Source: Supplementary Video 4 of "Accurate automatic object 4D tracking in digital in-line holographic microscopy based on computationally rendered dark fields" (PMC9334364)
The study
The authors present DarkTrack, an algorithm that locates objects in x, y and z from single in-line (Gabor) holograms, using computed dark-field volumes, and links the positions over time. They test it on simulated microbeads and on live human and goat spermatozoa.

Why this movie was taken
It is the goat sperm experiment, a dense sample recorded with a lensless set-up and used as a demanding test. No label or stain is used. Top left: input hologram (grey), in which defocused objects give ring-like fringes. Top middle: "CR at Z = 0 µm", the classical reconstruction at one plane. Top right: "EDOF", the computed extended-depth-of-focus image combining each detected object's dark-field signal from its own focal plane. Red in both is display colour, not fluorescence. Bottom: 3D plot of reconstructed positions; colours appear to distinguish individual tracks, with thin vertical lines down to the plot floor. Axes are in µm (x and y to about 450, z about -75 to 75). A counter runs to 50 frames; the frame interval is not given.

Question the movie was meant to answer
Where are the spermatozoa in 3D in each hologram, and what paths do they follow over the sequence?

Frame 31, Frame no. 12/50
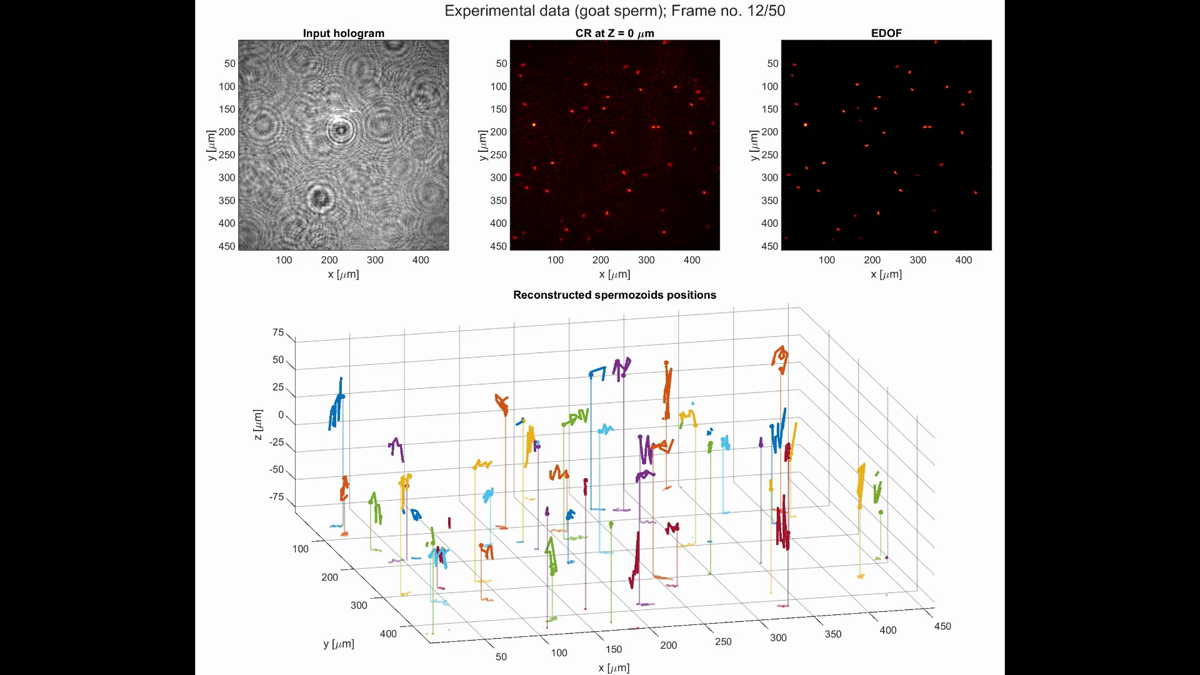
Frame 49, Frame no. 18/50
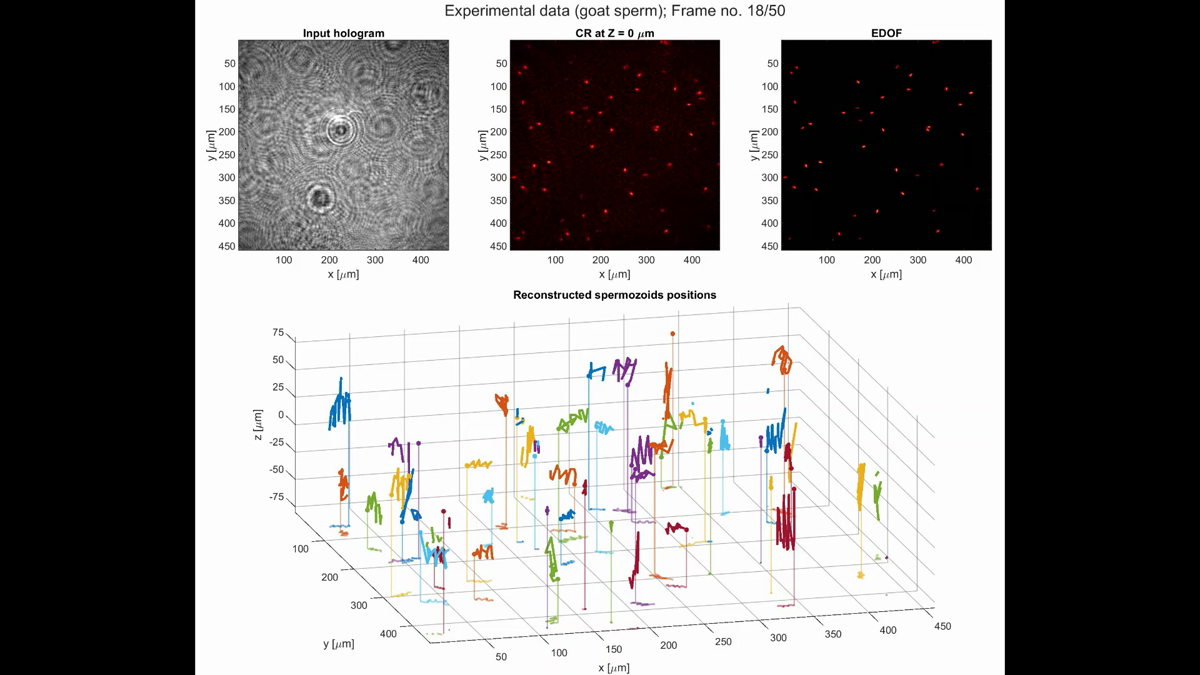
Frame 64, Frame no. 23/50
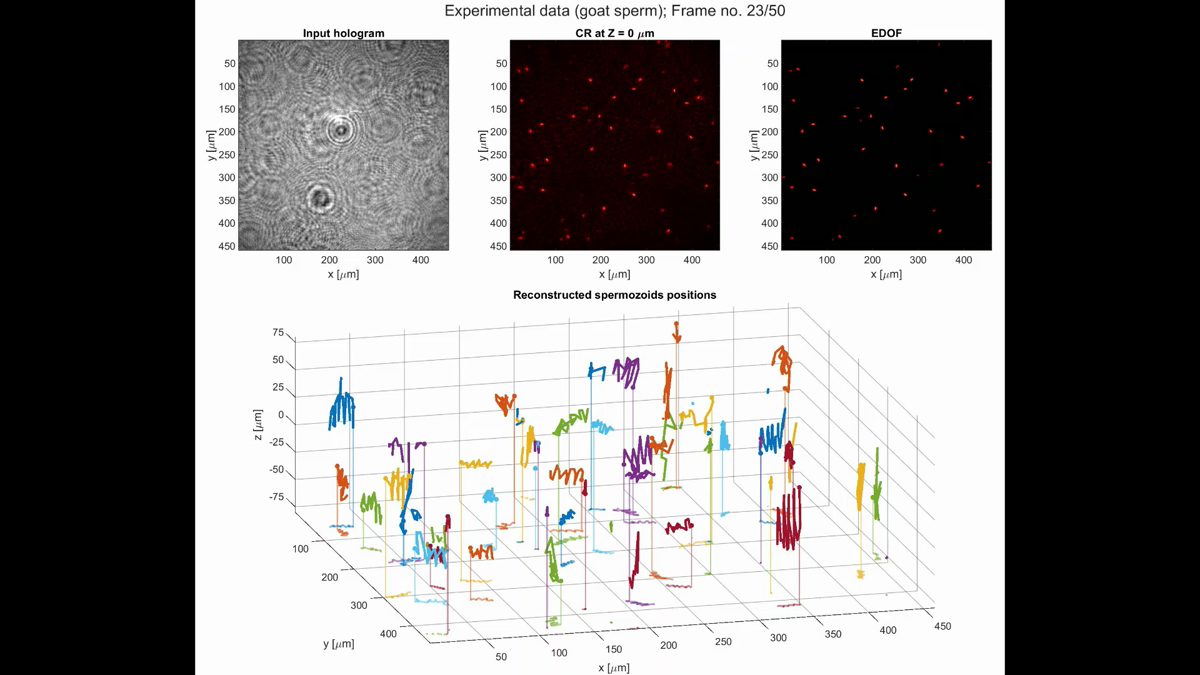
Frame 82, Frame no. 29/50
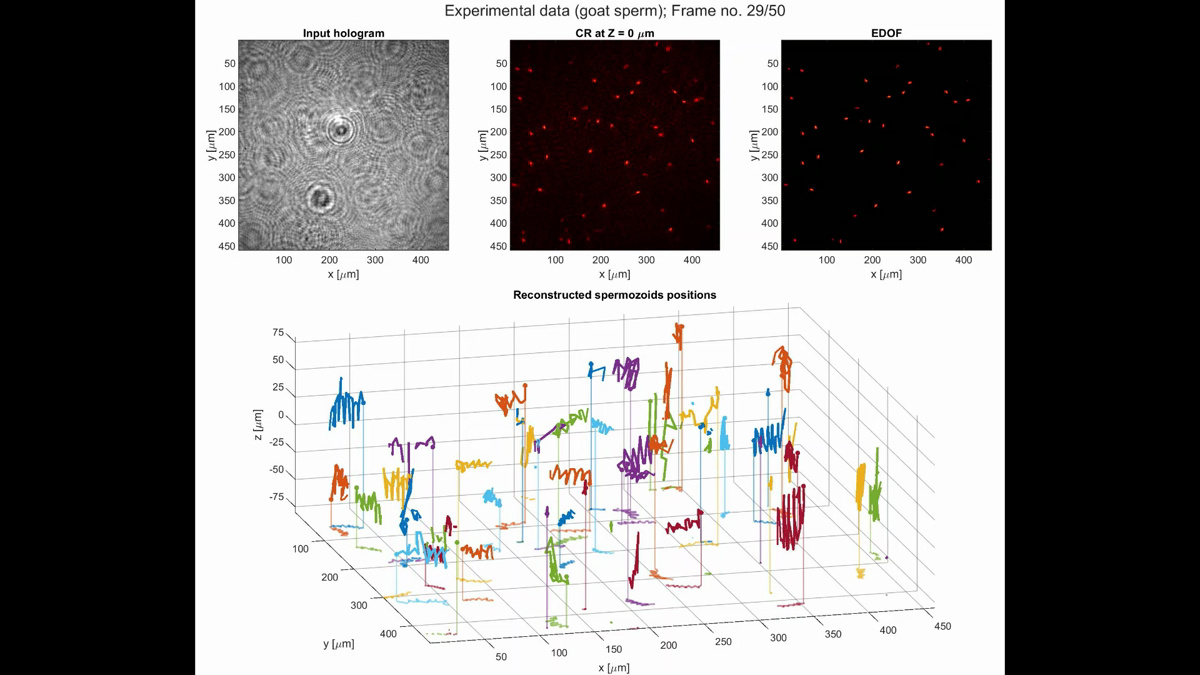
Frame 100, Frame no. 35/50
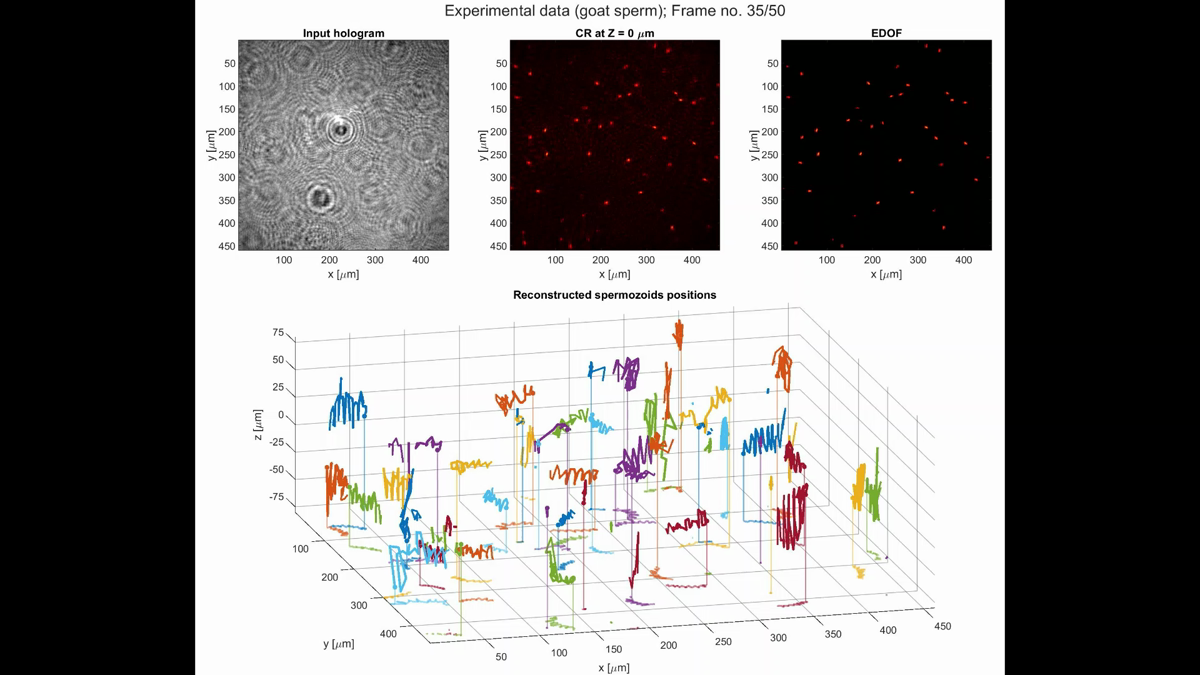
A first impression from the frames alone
The direction in which sperm turn depends on their depth. Seen in the frames: by the end most lateral paths are arcs. As tallied in the notes, all twelve of the lowest well-tracked swimmers bend counterclockwise in the image, nine of the ten highest bend clockwise, and the few between are mixed. Established knowledge: a chiral flagellar beat near a wall makes sperm circle, and one handedness viewed against two facing walls should look opposite in projection. Inference: one sperm population is probably reading out the two faces of the chamber, so a single hologram sequence would measure intrinsic beat chirality with its own built-in control. The background does not mention this. It also suggests that depth averaged over a track is meaningful even where single steps are not.

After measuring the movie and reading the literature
Goat sperm turn oppositely at two depths
In one recording of 36 moving goat sperm, all cells in the lower of two depth layers about 60 µm apart curve counterclockwise in the image and 14 of 15 in the upper layer curve clockwise, as expected, though not tested here, if one handed swimming stroke is seen at two facing walls.

The tests that would settle the cause, inverting the chamber, locating its surfaces and adding a flow tracer, cannot be run on this movie, and there is only one goat field. What can be tested is whether the direction in which a sperm curves goes with its depth. It does.

I tracked the bright spots through all 49 distinct holograms and obtained 36 motile paths, six of which needed manual relinking or depth restriction. Most are clear arcs with a zigzag of about five holograms and a radius near 38 µm. Depth came first from the plotted tracks, after fitting the plot's projection to its floor shadows. All 14 cells below -20 µm turn counterclockwise in the image; 13 of 14 above 20 µm turn clockwise; of the 8 between, 7 turn counterclockwise. A fit to depth alone finds two parallel, tilted sheets 63.5 µm apart: 14 clockwise and 1 counterclockwise in the upper, 0 and 21 in the lower. Without the six edited tracks, 29 of 30 fit.

The plotted z is noisy from step to step, so I measured depth again by refocusing the hologram panel. Cells come to focus sharply, and their depths agree with the plotted ones at rank correlation 0.97. There are again two sheets, 60 µm apart: 14 of 16 upper cells turn clockwise and 20 of 20 lower cells counterclockwise. Turn does not depend on x or y, and headings are scattered in each sheet, which argues against drift or flow.

Against the rule: track 16 breaks it in both measures; track 43 is low in one measure and intermediate in the other; three short tracks (1, 31, 55) have an unstable sign and track 52 a doubtful one.

The best reading is that the sheets are sperm gathered at facing chamber walls, each turning with one handedness relative to its own wall. That is inference. No goat chamber depth was found, although the set-up paper used a 100 µm chamber for human sperm. Absolute handedness is unknown, because the image could be mirrored. Reports that bull sperm can swim straight near surfaces or flip direction by rolling mean a fixed turn per wall should not be assumed.

The paper does not mention this; Figure 4d plots the arcs unsorted. The nearest paper opened shows bovine sperm lying at top and bottom surfaces, others show beat chirality acting at walls. I found no count of opposite turning at two walls for goat sperm. The principle is established, so this is a new case of a known kind, in one field of one sample; other movies cannot test it.

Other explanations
1. Depth error or plotting artefact: refocusing the holograms reproduces the depths (rho 0.97), and turn is computed from x,y alone. Both depth measures come from the same recording. About 2%.
2. Chance or selection by the observer: blind two-plane split gives p = 3e-8, and 29 of 30 unedited tracks fit. About 1%.
3. Field position, tilt or drift: no correlation with x or y, headings scattered, stationary objects move at most about 2 µm. About 2%.
4. Residual flow with opposite shear at the two walls, turning cells upstream: would align headings, which are scattered (resultant 0.14 and 0.25). No tracer, so not excluded. About 7%.
5. Turn sign tied to the optical axis, gravity or light, or two different subpopulations at top and bottom, and not to the walls: not excluded, since the chamber was not inverted. About 8%.

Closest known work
Nearest opened: PMC6199306 (passages): bovine sperm in 3D; cells without head spin lie very close to the top or bottom chamber surface. Same: two-surface layering in a farm-animal sperm. Differs: no turn sign per surface in the passages read.
PMC8780948 (opened): lensless microscope cited for this set-up; human sperm in a 100 µm chamber, two trajectories about 60 µm apart. Differs: no turn direction by depth in the passages read.
PMC13187331 (passages): bull sperm near top and bottom surfaces; straight in ordinary medium, circling in viscoelastic medium; 85% of pillar-trapped cells CCW. Differs: no comparison between surfaces in the passages read.
PMC4031982 (passages): beat chirality gives transverse drift of human and bull sperm at walls; lower and upper walls observed. Differs: under flow.
PMC6023239 (passages): mouse sperm share CW 3D path chirality; cites earlier work on head-roll direction against a coverslip. Differs: not turn sign at two walls.
PMC8387022 (passages): rolling controls straight or circular swimming in bovine sperm. Differs: not two walls.
PMC4438609 (opening of abstract only): bacteria circle near surfaces.
Left as new: a per-cell count in goat sperm of turn sign against layer in one hologram sequence. That facing walls should mirror a chiral swimmer's turn is established knowledge. The search covered ten queries of openly licensed papers; older closed papers were not searched.

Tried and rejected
A first z reading by best disc alone confused overlapping same-colour traces and mis-assigned colours; replaced by a path fit using line ink. Apparent exceptions 21 and 12 came from identity swaps at crossings and were relinked from coordinates and colour. Track 16 was not explained away by either depth measure and stays an exception. Looked for a field-position or heading explanation and found none. Absolute handedness and speed in µm/s were not attempted (image orientation and frame interval not given).

